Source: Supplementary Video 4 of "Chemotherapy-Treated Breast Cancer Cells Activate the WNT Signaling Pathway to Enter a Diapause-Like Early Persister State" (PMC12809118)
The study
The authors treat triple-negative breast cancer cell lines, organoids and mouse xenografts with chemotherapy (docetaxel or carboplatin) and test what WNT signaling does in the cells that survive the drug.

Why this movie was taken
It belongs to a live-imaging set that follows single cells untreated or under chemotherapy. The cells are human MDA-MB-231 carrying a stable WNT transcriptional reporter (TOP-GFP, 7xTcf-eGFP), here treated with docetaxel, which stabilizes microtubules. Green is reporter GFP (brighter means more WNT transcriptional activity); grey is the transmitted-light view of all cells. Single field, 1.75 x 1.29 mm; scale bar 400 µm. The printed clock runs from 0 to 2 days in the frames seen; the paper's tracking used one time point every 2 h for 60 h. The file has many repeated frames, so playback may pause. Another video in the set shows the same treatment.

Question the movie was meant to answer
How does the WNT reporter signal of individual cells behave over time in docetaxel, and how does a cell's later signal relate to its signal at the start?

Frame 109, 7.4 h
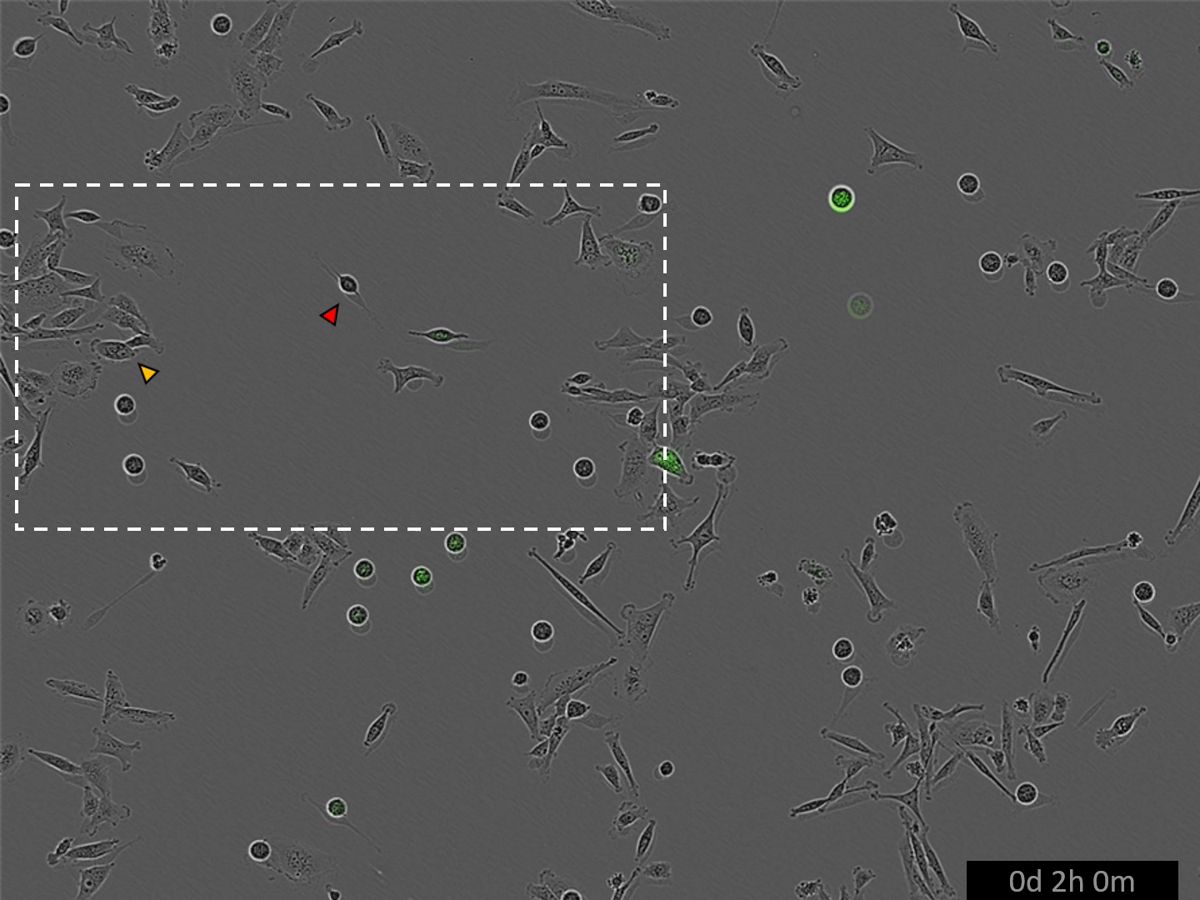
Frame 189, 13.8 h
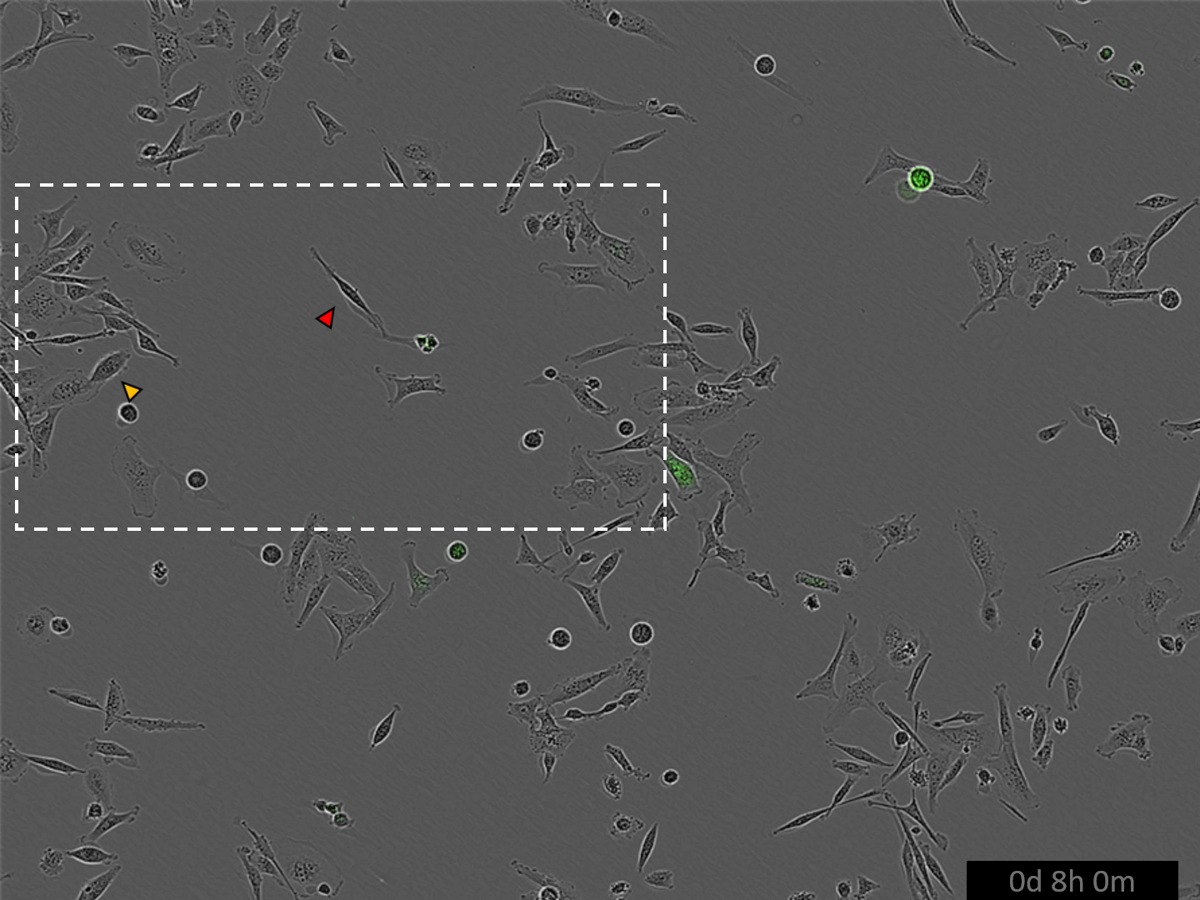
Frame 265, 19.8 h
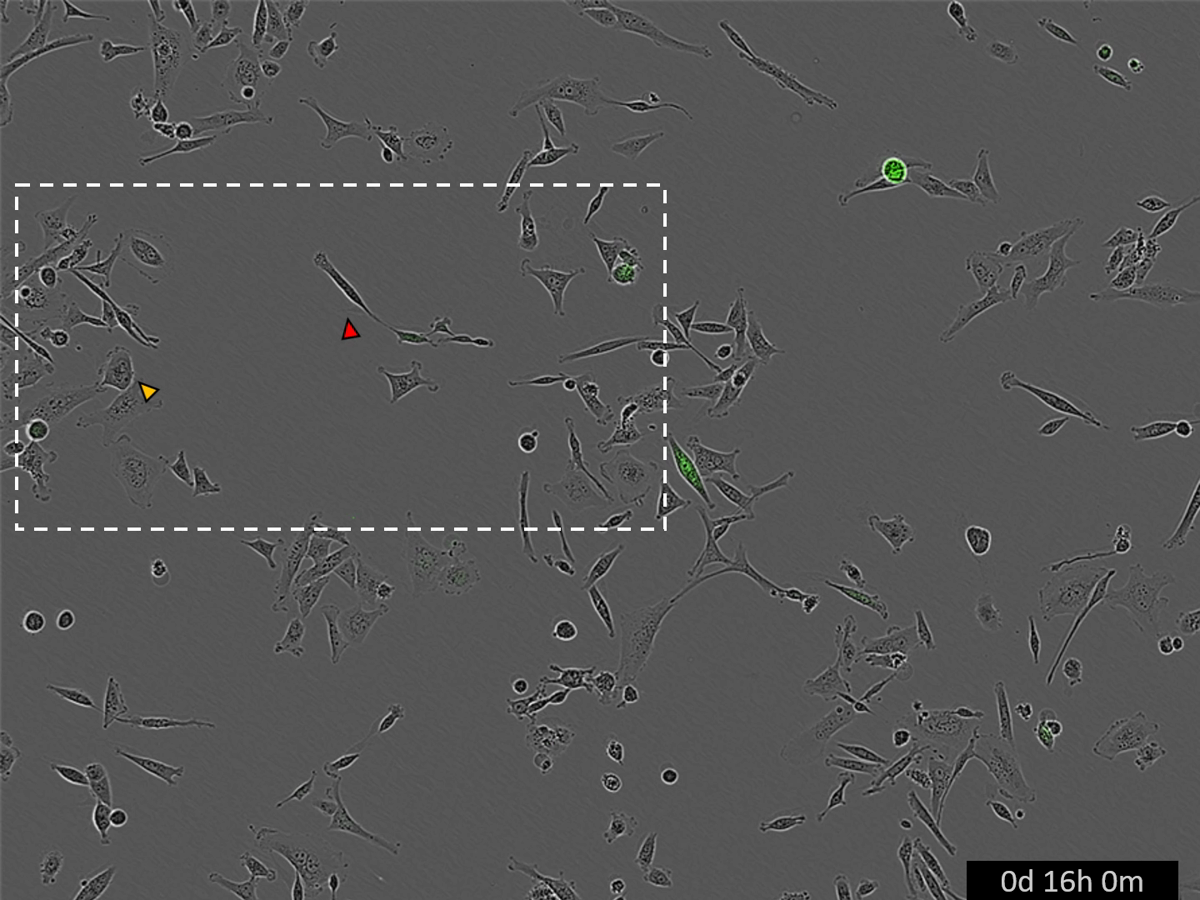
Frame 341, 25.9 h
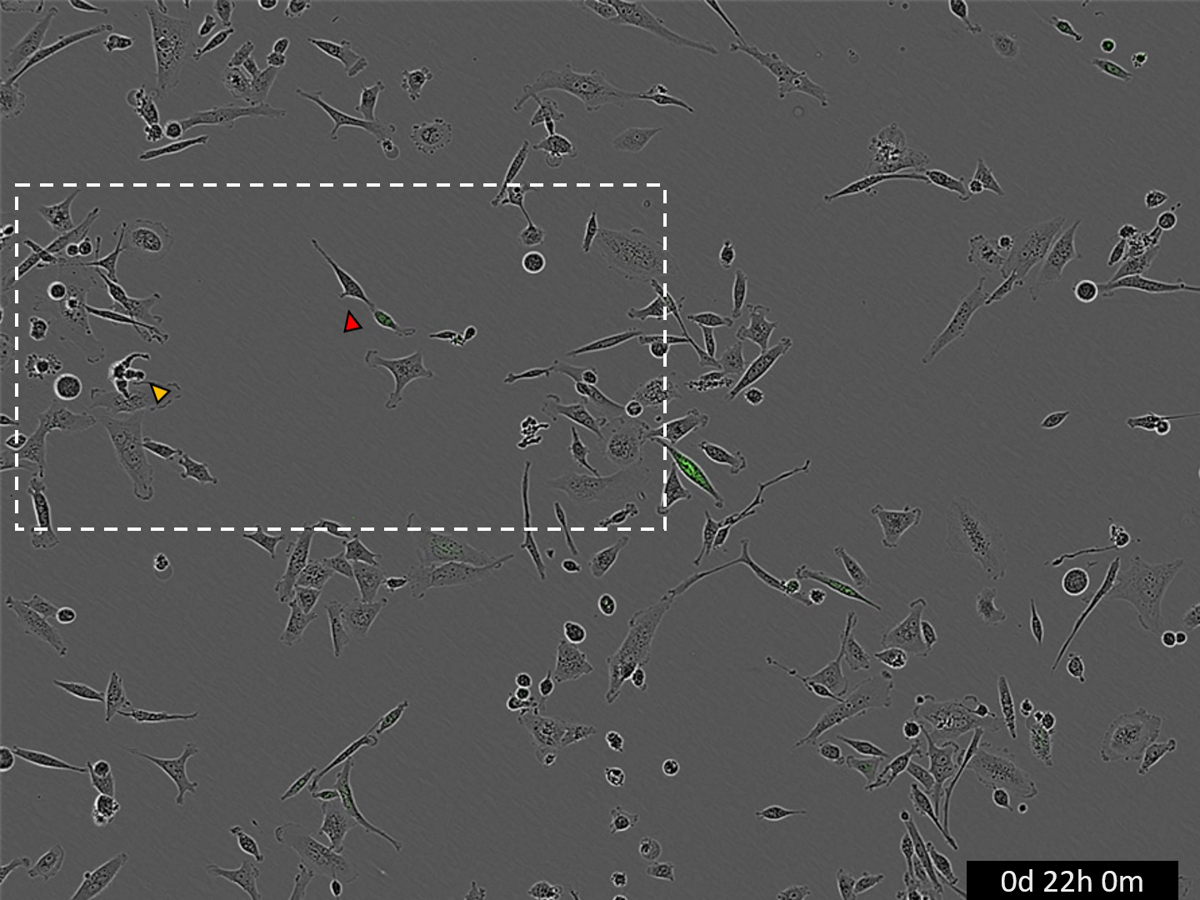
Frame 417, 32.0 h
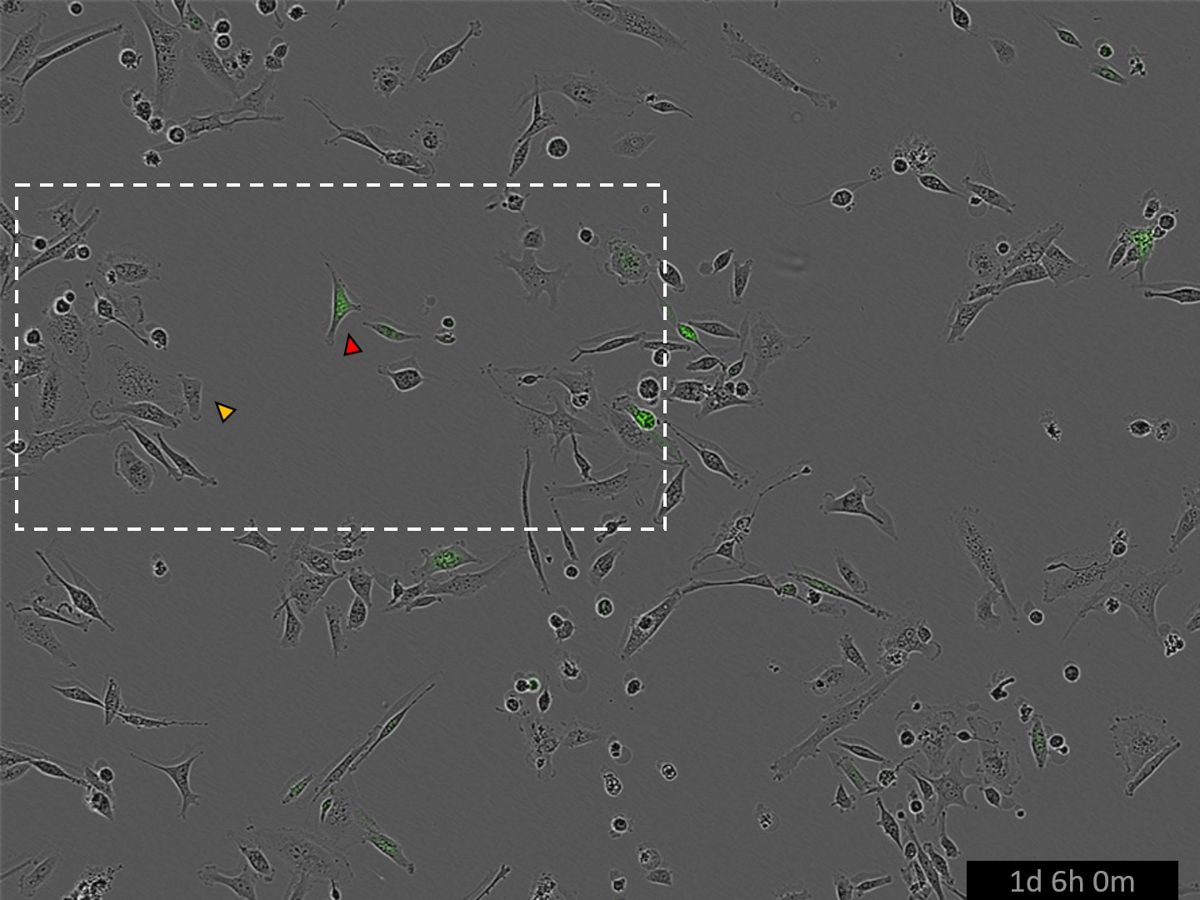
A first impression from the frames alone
Both followed dark cells switch on the WNT reporter about 18–20 h after an abnormal mitosis. Seen: the first arrowhead's cell is compact at 2 h, two joined bodies at 4 h and a single spindle by 6 h; its GFP first appears at 24–26 h. The second's cell divides unevenly at 22–24 h and gains GFP at 42–44 h. The clock times of onset differ by about 16–18 h, yet the delays after mitotic exit are similar. Both cells were attached and spread at onset, so rounding cannot explain the gain. Inference: a slow step after mitotic failure (a p53-independent stress response, changed cadherin contacts or a passage through G1/S) could release β-catenin. Only two cells, chosen by the authors, and untreated cells also activate in the companion movie.

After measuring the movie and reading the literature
No fixed mitosis-to-WNT-reporter delay in docetaxel movie
Two marked docetaxel-treated cells turn on a WNT reporter about 16–24 h after a mitosis, but among five traced lineages in the same field only those two fit that delay, so a fixed timer is not supported, although a looser influence of mitosis was not tested.

The decisive test, aligning many labelled cells to mitotic exit and to drug addition, cannot be run on this movie. A version with four lineages was indecisive: the spread was 12.6 h by clock and 10.7 h by exit. What follows is a test by counterexample.

The first reader's two cells are real. The red-arrow cell is compact at 2 h, two joined bodies at 4 h and one spindle at 6 h; GFP appears at 26 h. The yellow-arrow cell rounds at 20 h, is irregular at 22 h and leaves a large and a small cell at 24 h; the small one is visible at 42 h, earlier than reported. The delays, 18–24 h and 16–22 h, overlap. Both cells were spread at onset. That the red cell's division failed is inference.

As a fixed delay this holds in only 2 of 5 traced lineages. The cell beneath the yellow one exits at 10–12 h and appears at 44 h. Lineage G is green by 18 h after rounding at 10 h, and cell H turns dimly green at 32 h with no rounding seen before. In a random draw of rounding events, 1 of 6 clean dark exits, the red cell itself, was on within 24 h; five were not.

Some evidence points the other way. Event 2 divides at 4–6 h; one product stays dark, but a thin neighbour that may be its sister is green from 22 h. If so, 3 of 6 lineages fit. Event 12, already green, dims after mitosis and rises again 14–18 h later. A looser post-mitotic bias is therefore open.

Joint activation of neighbours looked attractive, because four cells around the yellow arrow appear at 40–44 h. A field-wide exploratory test found no clustering (P = 0.349).

Other movies do not settle it. In the untreated movie a cell at the yellow arrow is faintly green at 22 h, before a green rounded cell is seen there at 24 h; its previous mitosis was not traced. In carboplatin a rounded cell is faintly green by 10 h and one product is green at 12 h, but the arrowheads appear to change cells. Video 3 is the same field.

The paper reports de novo activation in 58 of 100 traced docetaxel cells; the passages and figures read, including Fig. 4F enlarged and S5, do not align onset to mitosis. Stress responses, cadherin changes and G1/S passage remain untested. The claim covers this one docetaxel field and the cells counted here.

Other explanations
1. Fixed ~18–20 h delay after abnormal mitosis (the proposal): about 7%. For: 2 of 5 lineages, possibly 3 of 6. Against: beneath-cell, G, H, and 5 of 6 clean random exits.
2. Mitosis raises the chance of activation without fixing its time: about 35%, overlaps with the best explanation. Untested: no matched no-mitosis denominator. The slightly smaller exit-aligned spread (10.7 versus 12.6 h, n = 4) and event 2 lean toward it; H and the dark exits lean away.
3. Local co-activation by shared ligand or contact: about 12%. For: the yellow cell, its sibling, the beneath-cell and a long cell to the left appear at 40–44 h. Against: the field-wide exploratory test came out negative (nearest-neighbour onset difference 11.07 h, shuffled 11.72 h, P = 0.349; automatic onsets include errors), and adjacent cells stay dark.
4. Rounding artefact: under 5% for the two marked cells, spread at onset; real for cell A.
5. Global display change: under 5%; constant background, neighbours at 0.

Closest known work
Nearest: PMC12809118 (source; passages opened). Same movie and same de novo activation; mitosis not analysed in what was read. What is left as new is only the two-cell delay, which did not hold as a rule here.
PMC4874687 (passages opened): Cyclin Y/Ccnyl1 enhance WNT signalling in mitosis through LRP6 phosphorylation in mammary stem/progenitor cells. Same: cell-cycle link. Differs: boost in M phase, no taxane, no ~20-h delay.
PMC12868629 (passages opened): nuclear β-catenin in etoposide-senescent MDA-MB-231. Same: cell line, drug-linked activation. Differs: no mitotic timing in the passages read.
PMC9960874 (opened): mitotic slippage in doxorubicin-treated MDA-MB-231; no match for WNT or catenin.
PMC11239069 (opened): docetaxel-induced polyploid ovarian cells; no match for Wnt, catenin or slippage.
PMC6274067: abstract opening only, not opened.

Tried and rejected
Local clustering of onsets: tested, negative (P = 0.349). Alignment by clock versus exit: tested, indecisive with four lineages.

My first count of the random events was wrong. It omitted that event 0 is the red cell and event 7 the beneath-cell, and it counted event 2 as dark. On tracing, event 2 has a green neighbour that may be its sister, so it is now unresolved. Events 3 and 8 are unassigned (event 8's crop reaches 12.3 at 32 h, apparently from a cell moving in); 4, 6 and 13 are not clear mitotic exits; 11 and 12 were green before.

Automatic onset listing was used only to choose cells and for the exploratory test. Candidates B, C, D, E and I were too crowded or rounded to assign a mitosis; F was green from the start. Registration was computed but not applied. Video 6's tracks were not used: between 10 and 12 h the yellow arrow appears to move from a dark spindle to a product of another, rounded cell, and the red arrow to that spindle.

